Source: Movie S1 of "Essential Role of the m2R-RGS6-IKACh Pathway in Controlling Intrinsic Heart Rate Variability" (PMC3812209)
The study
The authors examine the signalling pathway from the m2 muscarinic receptor to the potassium channel IKACh in the heart's pacemaker, and what the G protein regulator Rgs6 does in it. They use isolated hearts, single pacemaker cells, live mice and human subjects.

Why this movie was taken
It is part of the single-cell work. Sinoatrial node (pacemaker) cells were freshly isolated from adult mice, plated and loaded with the calcium dye Indo-1, with no agonist mentioned. Left panel, labelled WT: wild type. Right panel, labelled RGS6 KO: Rgs6-/-. Indo-1 emission was collected at 405 and 485 nm through a 40x objective, and the ratio reports calcium. The movie is greyscale; the paper does not say whether it shows the ratio or one channel, or whether darker means more calcium. Recordings were streams of 1078 frames with 15 ms exposures, analysed over 16 s; the file has 329 frames, so its time step is uncertain. No clock or scale bar.

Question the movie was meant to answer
How does calcium behave over time in a pacemaker cell of each genotype, and do the two differ?

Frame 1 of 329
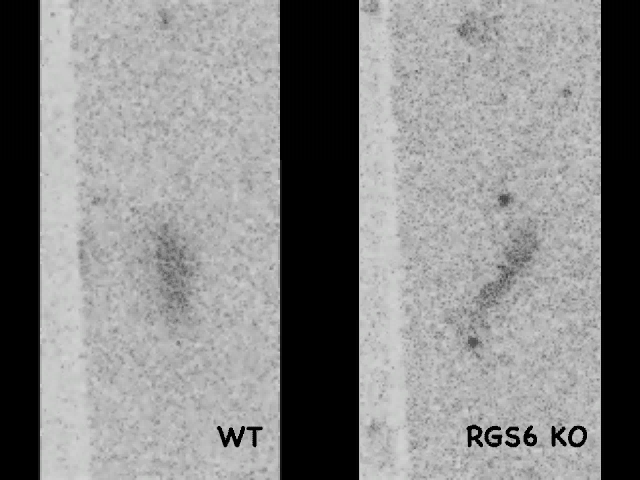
Each panel holds one pacemaker cell isolated from the mouse sinoatrial node, cut off from nerves and neighbours, so any rhythm must come from within the cell. In such cells generally, HCN channels and calcium release from the sarcoplasmic reticulum through ryanodine receptors, driving inward sodium-calcium exchange, depolarise the membrane until L-type calcium channels open. The resulting action potential triggers a cell-wide calcium transient, then SERCA and the exchanger clear the calcium. Each transient therefore marks roughly one beat.

The brake on this cycle is the m2 receptor: it activates Gi/o, whose Gβγ subunits open IKACh, hyperpolarising the cell and slowing its drift to threshold. Rgs6, with Gβ5, speeds GTP hydrolysis on Gα and so shuts the brake off. With no agonist mentioned, the comparison probably asks whether losing Rgs6 lets basal G protein activity slow spontaneous firing; a slower knockout would fit that.

Both cells have kept Indo-1 and the elongated form typical of nodal myocytes, the wild type a short, blurred spindle and the Rgs6-/- cell more slender. Both stand out darker than their surroundings, but one frame cannot separate resting dye signal from a transient, nor show whether darker means more calcium. Neither beating nor a genotype difference can be judged yet.

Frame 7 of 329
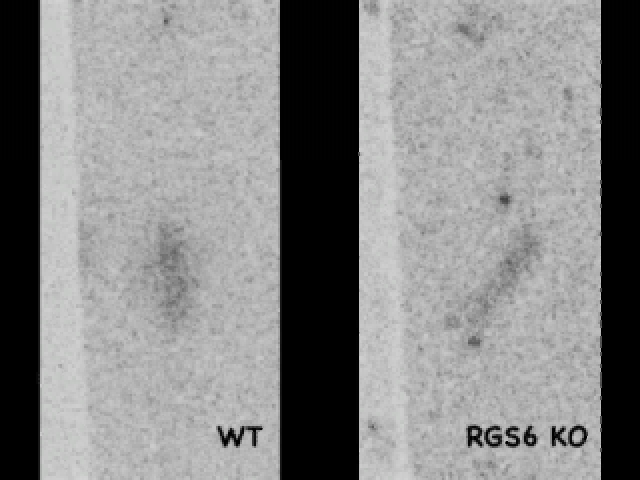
The Rgs6-/- cell begins an abrupt calcium change at the very end of this interval, while the wild-type cell stays at rest. The knockout's Indo-1 contrast is steady for five frames, then falls by about a quarter over the next two, all along the cell. That is several times its frame-to-frame noise, and the particles beside it stay distinct, so it is not defocus. A step this fast and this widespread suggests an action potential: L-type channels open and trigger ryanodine receptors throughout the cell. If so, lighter means more calcium, as in the 485 nm channel, where Indo-1 dims on binding calcium. One onset cannot settle that, because calcium being cleared on a reversed display would also fade the cell, though clearance should be slower. The cell has not yet clearly shortened.

The wild-type spindle keeps its contrast, as expected of a pacemaker cell between beats, when HCN current and sodium-calcium exchange slowly depolarise the membrane; neither is reported here. The interval lasts about 0.3 s if the file spans 16 s, or 0.09 s at 15 ms per frame. Firing first says nothing about rate.

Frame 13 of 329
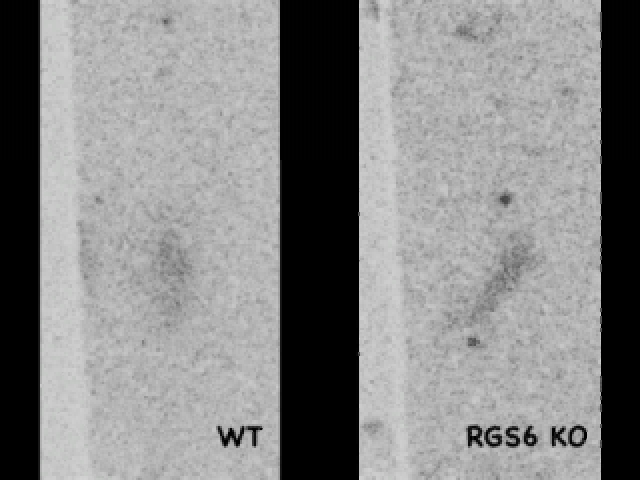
The Rgs6-/- cell completes its calcium rise and contracts, and the wild-type cell then starts to fire. The knockout is palest at about frames 8 to 10, having lost about a third of its Indo-1 contrast, and is regaining it by frame 13. From frame 8 one end of the knockout is drawn in by about a tenth of the cell's length, while the particles beside it stay in place. The shortening follows the paling by a few frames. Calcium must reach troponin before the myofilaments pull, so this order is good evidence that paling is a calcium rise, and that the return is SERCA and sodium-calcium exchange removing it.

The wild-type contrast begins to sag near frame 10 and has lost about a third by frame 13, along the whole spindle. By the same reading this is the onset of its own transient, with L-type entry triggering release from the sarcoplasmic reticulum, and it is still in progress. The wild type does not measurably shorten, which fits the sparse myofibrils of many nodal cells, though its blurred ends could hide a small contraction. The knockout leads by about six frames, but one beat from each cell cannot give a rate.

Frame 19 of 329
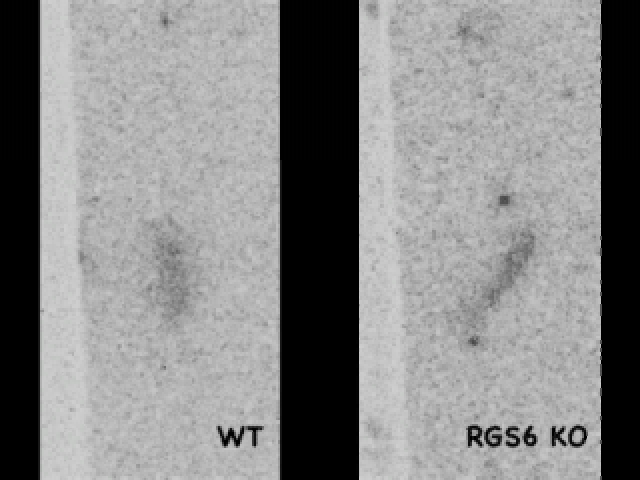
Both pacemaker cells are now clearing calcium. The wild-type Indo-1 contrast bottoms out at about frames 15 to 16, at roughly half its resting value, then recovers most of the way by frame 19 along the whole spindle. The fall took about four to five frames, and the return has now begun: the release that started in the previous interval reached its peak, then SERCA began refilling the sarcoplasmic reticulum while the sodium-calcium exchanger exported the rest. The spindle keeps its length throughout.

The Rgs6-/- cell is further along. Its contrast climbs from four fifths to nearly its resting value, and the end that had been drawn in moves back out to its starting place by about frame 19. Relaxation as contrast returns is what falling calcium should do once it leaves troponin, and it strengthens the reading that lighter means more calcium. Each cell has thus fired once, the knockout about six frames before the wild type. With one beat apiece, and no intervals yet, slower firing from prolonged Gβγ-IKACh signalling cannot be judged.

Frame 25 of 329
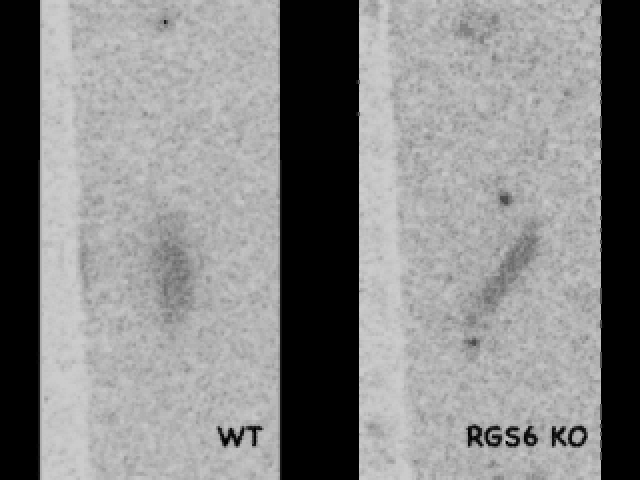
Both pacemaker cells finish recovering and enter diastole. The wild-type Indo-1 contrast completes its climb to the resting value by about frame 23 and holds there. The Rgs6-/- cell, which fired first, creeps up over the same frames and is back at its starting contrast by the end. The last part of each return is slow, as expected when SERCA and sodium-calcium exchange work on a falling calcium load. Neither cell pales again, and the knockout holds its full length.

During this quiet phase, such cells generally drift toward threshold on HCN current and sodium-calcium exchange, partly driven by small local releases under the membrane; none is resolved here. This is also the phase in which extra IKACh in the knockout would act, by holding the membrane more negative. About 1.2 s has passed if the file spans 16 s, or 0.4 s at 15 ms per frame. A mouse nodal cell at 37 °C in other work fired about five times in 1.5 s (PMC4353302), so one beat apiece by now sits more easily with the shorter estimate, although this recording's temperature is not given.

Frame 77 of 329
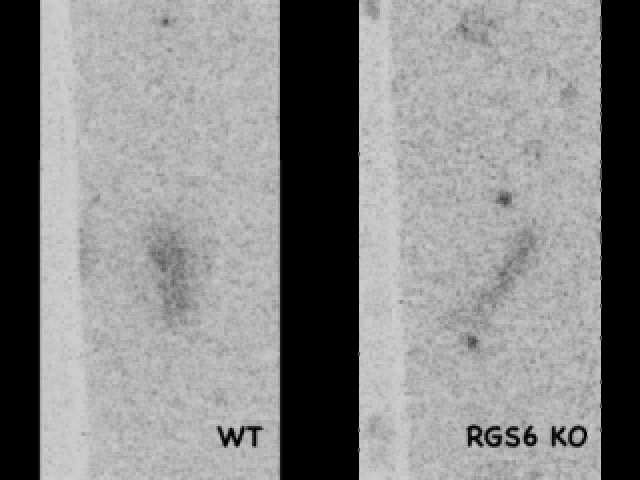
The wild-type pacemaker cell keeps a steady beat, while the Rgs6-/- cell waits longer before its latest one. The wild-type Indo-1 contrast drops twice, near frames 36 and 60, along the whole spindle each time. With its first beat near frame 12, this gives intervals of about 24 and 25 frames. Each drop takes two to three frames and the return about twice that, matching fast ryanodine-receptor release and slower clearance by SERCA and sodium-calcium exchange.

The knockout fires near frame 34, about 28 frames after its first beat, and then not again until frame 76, where it is paling in the current frame. That second interval is about 42 frames, during which the wild type fired twice. In the pause the knockout's contrast stays flat and at full strength, so calcium is not being cleared unusually slowly and no small cell-wide transient is hidden there. The delay lies in reaching threshold, where persistent IKACh through unrestrained Gβγ would act by opposing diastolic depolarisation. That cause is only inferred. The beat near frame 34 again draws in one end of the knockout, less than the first beat did.

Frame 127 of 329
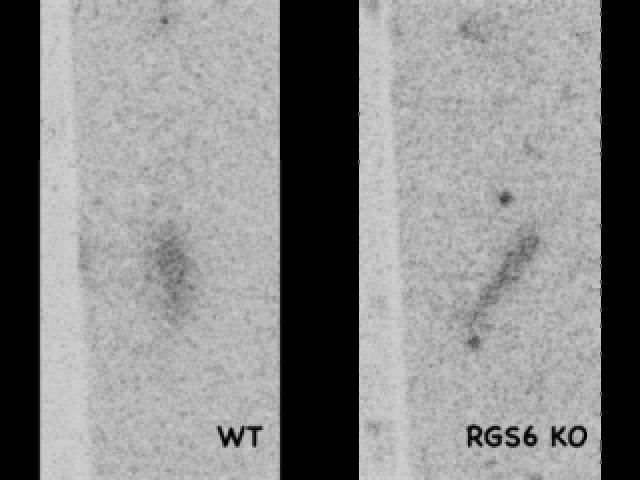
The Rgs6-/- cell resumes beating at an interval close to the wild type's, so its slowing is not constant. Its transient from frame 76 peaks near frame 80 and clears, with one end of the cell drawn in by about a tenth of its length and then relaxing. It fires again near frame 103, only about 27 frames later. This beat is its weakest so far: the Indo-1 contrast falls by about a quarter instead of a third, and the cell shortens by only a few per cent. Smaller calcium release with weaker contraction is a consistent pair. Probably its sarcoplasmic reticulum released less, or its L-type trigger was smaller; neither was measured.

The wild type fires near frames 85 and 110, about 25 frames apart, with its usual fall of more than two fifths. It shows no measurable shortening. Both cells are quiet and back at resting contrast by the end of the interval.

The knockout's intervals so far, about 28, 42 and 27 frames, vary far more than the wild type's. Fluctuating K+ current near threshold could do this, but isolated nodal cells also vary on their own.

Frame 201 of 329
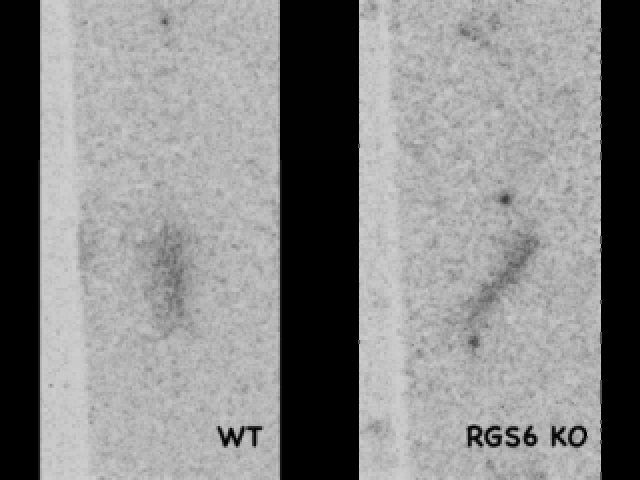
The Rgs6-/- cell makes its longest pause, about 54 frames, while the wild type keeps its rhythm. The knockout fires near frame 129 and then not until frame 183. The wild type fires near frames 132, 159 and 185, at intervals of about 22, 27 and 26 frames. Throughout the knockout's pause its Indo-1 contrast and length stay at their resting values, with no cell-wide transient, so calcium was cleared normally and the action potential was what failed to come. The pause is close to twice its shorter intervals of about 27 frames, as if one beat had been dropped. Unrestrained Gβγ-IKACh current could hold the membrane short of threshold for that long, but voltage is not recorded here.

The beat that ends the pause is the knockout's deepest, a fall of about a third, and its strongest contraction, with one end drawn in by about an eighth of the cell's length. The shortening follows the calcium rise by a few frames. A longer rest probably gave the sarcoplasmic reticulum more time to refill and its release channels more time to recover.

Both cells return to their usual resting contrast, with no sign of calcium overload.

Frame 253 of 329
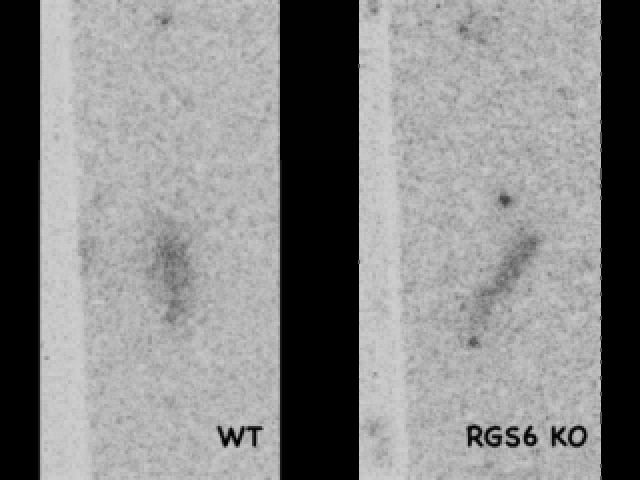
The Rgs6-/- cell is beating regularly again, but slightly more slowly than the wild type, so it falls behind beat by beat. The wild type fires near frames 210 and 233, after intervals of about 25 and 22 frames. The knockout fires near frames 211 and 238, after about 28 and 27. It led the wild type by about two frames at the previous beat, nearly coincided with it at frame 211, and now lags by about five. Two separate cells cannot be coupled, so this slip is simply two different periods.

The knockout therefore differs in two ways: its ordinary cycle is a few frames longer, and earlier it also inserted long pauses. Tonic IKACh through unrestrained Gβγ could lengthen the ordinary cycle by flattening diastolic depolarisation, and could cause a pause when the balance near threshold tips toward potassium current. This is inferred, since neither current nor voltage is shown.

Knockout transients remain shallower, with contrast falling by about 30% against just over 40% in the wild type, though dye loading or cell thickness could explain that. Its contractions are modest here, about 5% of its length. Resting contrast is unchanged in both, which argues against rundown.

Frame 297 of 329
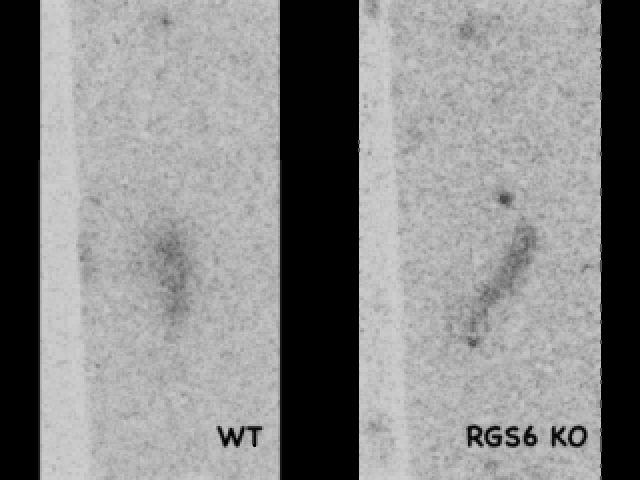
The wild-type cell fires twice and the Rgs6-/- cell once, so the gap between their rates widens. The wild-type Indo-1 contrast drops near frames 256 and 278, about 23 frames apart, each time along the whole spindle and with the usual quick return. The knockout fires near frame 269, about 31 frames after its previous beat and midway between the two wild-type beats. Its lag, about five frames at the last beat, has therefore grown to about 13, more than half a wild-type cycle. It appears to lead the wild-type beat at frame 278 only because it is so late after the one at frame 256.

After that beat the knockout regains its contrast and its length by about frame 280 and then stays quiet to the end of the interval, 28 frames after its onset. That already matches most of its shorter cycles, and it still shows no sign of the next transient. The wild type has been quiet for about 19 frames, within its normal diastole. The knockout is again slow to reach threshold, with calcium at rest meanwhile, which fits excess IKACh but equally any weaker depolarising current.

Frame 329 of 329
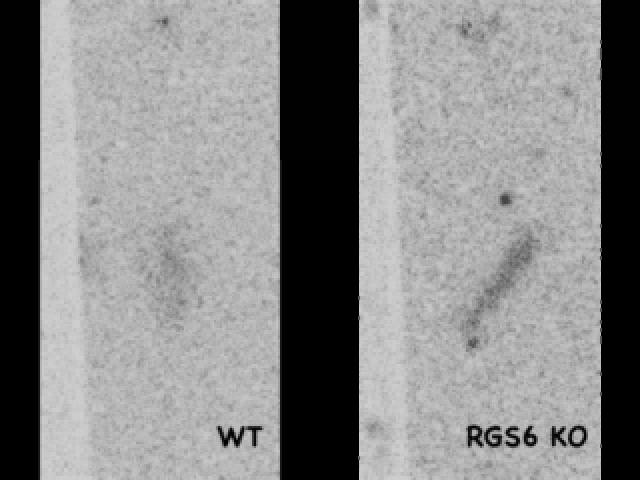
The Rgs6-/- cell ends another long pause, while the wild type keeps its pace. The knockout fires near frame 315, about 46 frames after its previous beat, and no smaller cell-wide transient interrupts that gap. The wild type fires near frames 302 and 328, about 25 frames apart, and is caught mid-fall in the last frame.

The knockout's Indo-1 contrast drops by about 30% and is back near rest by frame 326. One end of the cell is drawn in by just under a tenth of its length, a few frames after the calcium rise. Its transient lasts only a frame or two longer than the wild type's, far less than the 20 or so frames added to this cycle. The extra time therefore lies between transients: the membrane took longer to reach threshold, and slow clearance by SERCA and sodium-calcium exchange cannot account for it.

Persistent Gβγ-driven IKACh, no longer curbed by Rgs6, would do that. Tonic hyperpolarising current would lengthen every cycle, and a fluctuating one would add pauses like this. One cell per genotype, with no IKACh blocker and assuming both panels share a time step, cannot prove it.

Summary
Isolated pacemaker cells generate their own rhythm. Generally, HCN current and sodium-calcium exchange bring the membrane to threshold, L-type channels and ryanodine receptors raise calcium, and SERCA and the exchanger clear it. Both cells show this cycle. The wild type fires 14 times, from frame 12 to frame 328, at intervals of 22 to 27 frames (mean 24.3). The Rgs6-/- cell fires 10 times, near frames 6, 34, 76, 103, 129, 183, 211, 238, 269 and 315, at intervals of 27 to 54 frames (mean 34).

Indo-1 contrast falls along each cell almost together, within two to three frames in most beats, and returns more slowly. Lighter means more calcium, almost certainly: the knockout shortens at every beat, a few frames after it pales, and relengthens as contrast returns. The wild type does not measurably shorten. Resting contrast is stable in both, so neither runs down.

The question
Calcium cycles spontaneously in both cells, and they differ. The knockout is slower, at about 70% of the wild-type rate, and much less regular: its intervals vary by about 30% of their mean, against 6% in the wild type. Isolated rabbit nodal cells vary by about 5% (PMC3695077), so the wild type looks ordinary. Six knockout intervals last 27 to 31 frames, and three last 42, 46 and 54.

The added time is diastole. Knockout transients last only about one frame longer, while the quiet time between them grows from about 18 to 27 frames. Persistent Gβγ-IKACh signalling without Rgs6 would slow diastolic depolarisation in this way, and Rgs6-/- mice in other work have a lower resting heart rate (PMC5905881). The movie shows neither voltage nor current, and one cell per genotype cannot establish the mechanism. Ratios assume the panels share a time step. Mean cycles are about 0.36 s and 0.5 s at 15 ms per frame, or 1.2 s and 1.7 s if the file spans 16 s.

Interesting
The knockout alternates between a nearly normal cycle and long pauses, one of them about twice the short interval, as if a beat were dropped. Extra potassium current could hold the cell near threshold, where small fluctuations decide whether it fires. Confidence is high that the pauses are real in this cell, low on cause. Voltage recording from many cells, with and without the IKACh blocker tertiapin-Q, would show whether subthreshold oscillations fill the pauses.

The knockout's strongest contraction and deepest transient follow its longest pause. Rest may let the sarcoplasmic reticulum refill and its release channels recover. Confidence is low: across all nine intervals the link is weak, and one strong contraction follows a short interval. Pacing at set intervals, with caffeine to measure the store, would test it.

The knockout's transients are shallower, about 30% of resting contrast against 42%. Stronger Gi/o signalling could lower cAMP and so L-type entry and store loading, but dye loading or cell thickness could explain it. Confidence is low. Calibrated Indo-1 ratios and L-type current recordings would separate these.

